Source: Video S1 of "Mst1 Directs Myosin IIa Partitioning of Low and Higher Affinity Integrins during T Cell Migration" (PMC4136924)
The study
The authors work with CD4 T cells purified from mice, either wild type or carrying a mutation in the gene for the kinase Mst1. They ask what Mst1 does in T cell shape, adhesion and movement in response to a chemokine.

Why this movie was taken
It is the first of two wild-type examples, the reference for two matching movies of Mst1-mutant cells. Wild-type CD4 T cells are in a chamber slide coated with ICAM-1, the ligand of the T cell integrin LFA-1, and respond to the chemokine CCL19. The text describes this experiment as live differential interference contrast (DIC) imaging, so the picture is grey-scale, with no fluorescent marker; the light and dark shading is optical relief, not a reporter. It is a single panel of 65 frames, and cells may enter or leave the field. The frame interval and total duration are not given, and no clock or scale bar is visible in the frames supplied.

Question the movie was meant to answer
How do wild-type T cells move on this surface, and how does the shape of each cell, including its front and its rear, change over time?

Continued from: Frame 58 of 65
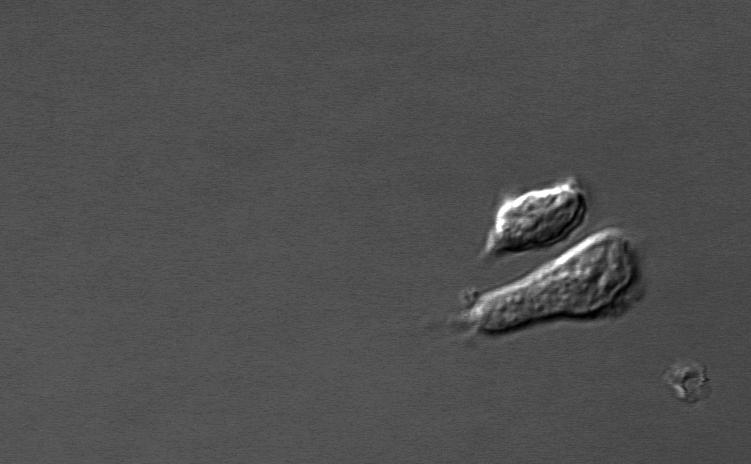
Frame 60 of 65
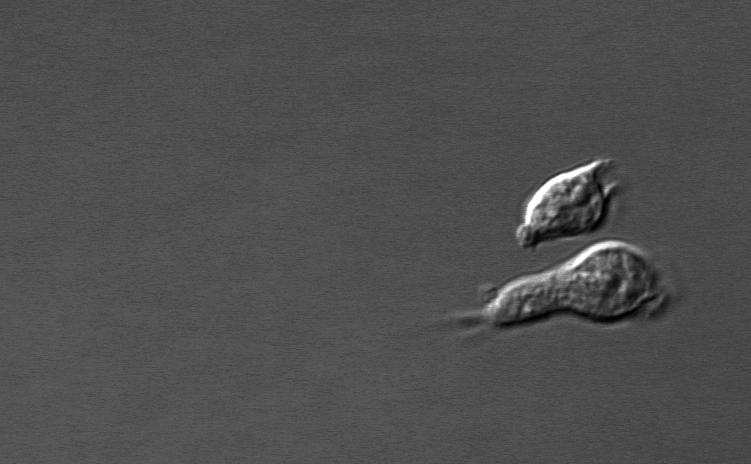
The second T cell now crawls in earnest along its new axis. Its front first pushes out two thin spikes while the pointed rear pulls in. The whole body then moves up behind them, about a quarter of its length overall, and fills the base of the longer spike, drawing the front to a taper. Actin bundles or folded ruffles probably form the spikes. The rear gathers into a small round knob like its earlier one, probably a new uropod, so release at the back now matches protrusion.

The first T cell veers away from its neighbour. The corner beside that cell rounds off and sinks back, while the ragged fringe gathers into one fold at the far corner, suggesting that Rac-driven actin has shifted there again. Front and tail each advance roughly a tenth of its length, and a waist returns behind the rounding body, probably from another myosin II squeeze. Two straight threads still trail from the uropod, so its ICAM-1 contacts had not all released, as my last note implied.

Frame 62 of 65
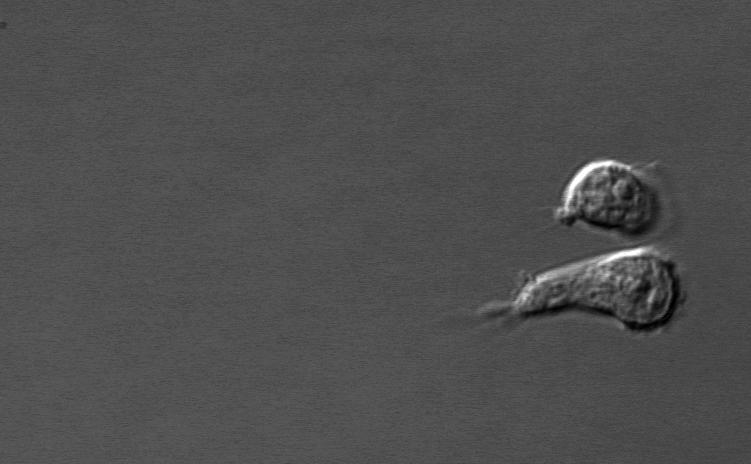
The second T cell trades its spiky tip for a broad lamella and speeds up. One spike disappears and the other shrinks to a thin thread, while a faint sheet fans out around the front and the flank facing its neighbour. The body then spreads into that side, turning the tapered cell into a dome. Rac-driven actin has probably widened the front, swinging its axis toward the first cell. The knob advances by over a third of the cell's length and now trails fine threads. This supports a working uropod whose LFA-1–ICAM-1 contacts release as fast as the front advances.

The first T cell continues veering away. A thin sheet spreads over its face with ragged ruffles at the far corner, then the body fills that corner and leaves only a low fringe. Its tail gains about a seventh of its length, slightly more than the front, with threads still attached. The waist becomes a one-sided bend, so turning probably contributed to the constriction I attributed to myosin II squeezing.

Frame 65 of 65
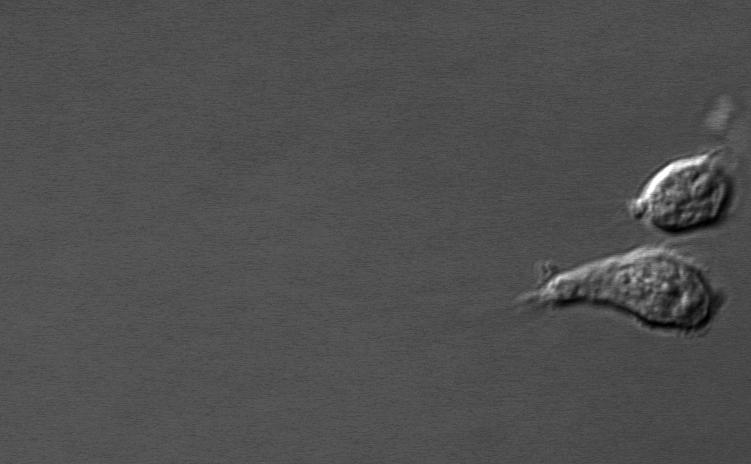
The second T cell is now the faster crawler, moving about twice as far as the first, with front and uropod in step: both advance about three-quarters of its short length at a fairly steady pace. A faint, broad lamella stays ahead while the dome becomes a triangle, then an oval. The corner facing its neighbour rounds off, so the swing toward the first cell did not last; a spike, perhaps a folded ruffle, rises at the opposite front corner. The uropod knob persists and keeps up, so LFA-1 contacts behind it are probably releasing promptly.

The first T cell returns to front-led advance. Its tail moves most early, then slows as the front speeds up behind a renewed sheet and ragged ruffles at the far corner. The body fills that corner, the bend opens into a taper, and the tail threads shorten, probably as ICAM-1 contacts release.

Together, these wild-type cells combine a shifting front, probably Rac-driven, with a rear that usually catches up, probably through myosin II contraction. The second cell's repeated rounding shows that polarity can fail and recover.

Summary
Crawling T cells extend a thin front, probably by Rac-driven actin, grip ICAM-1 through LFA-1, and bring up a narrow uropod as myosin II contracts and rear contacts release. CCL19 and these molecules are known from other work; DIC shows only shape and movement.

The first cell stays polarized throughout, travelling roughly three of its own lengths. Its front swings by frame 17, splits into two lobes from about frame 23 and returns to one by frame 30, when the cell is about a third longer than at the start. Its rear then catches up (frames 33–38), leaving it slightly shorter than it began, and alternating protrusion, shortening and turning continue to frame 65.

The second cell is far less stable. It polarizes by frame 19, repolarizes by frame 22, and loses then rebuilds its front (frames 30–33). It meets the first cell by frame 36, backs away by frame 45 and rounds up at frame 51. It repolarizes by frame 58 and crawls quickly to frame 65. A third cell enters behind a ragged front, rounds up, then polarizes in the same direction again by about frame 40 and leaves. A fourth only crosses a corner (frames 4–6).

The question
The movie answers the question partly. These wild-type cells crawl with one dominant, broad front that is continually remodelled and a narrow rear that usually keeps pace. Front splitting is brief and resolves (frames 23–30). The first cell's rear lengthens into a tail but never anchors it for long (frames 25, 38, 65), and its threads leave no lasting trail. In the first Mst1-mutant movie, by contrast, beaded strands remain on the slide along the cell's path. The second cell can lose its shape and recover it (frames 51–65), so polarity is not constant even in wild type; the other wild-type movie also has small cells that stay rounded while a larger one crawls.

Missing times and scale prevent speed measurements, and no gradient direction is given, so directed migration cannot be judged. So few cells cannot establish Mst1's role, which needs counts across many wild-type and mutant cells.

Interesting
1. The first cell alternates front advance with rear-led shortening. Its rear gains nearly three times as much as its front in frames 33–38, its front about twice as much as its rear in frames 38–43, and the rear leads again in frames 43–45. Protrusion and contraction may inhibit each other or share membrane tension. I am fairly sure of the alternation, but not its cause. Simultaneous F-actin and myosin II reporters, with partial ROCK or Rac inhibition, could test it.

2. The second cell backs away after contact, rounds beside its neighbour, then moves roughly parallel to it (frames 38–65). Contact could weaken its adhesion or reset its polarity, but its front had already collapsed before contact at frame 30. My confidence is low. Many collisions could be compared with isolated cells, using interference reflection microscopy to follow adhesion.

3. The second cell's rear knob appears while its front is still shifting (frames 22–32), and a similar knob returns when fast crawling resumes (frame 60 onward). A rear that keeps its side of the cell might help select the front. Confidence is moderate for the timing, low for causation. Imaging labelled ezrin with F-actin, then locally activating RhoA, would test which end sets polarity.

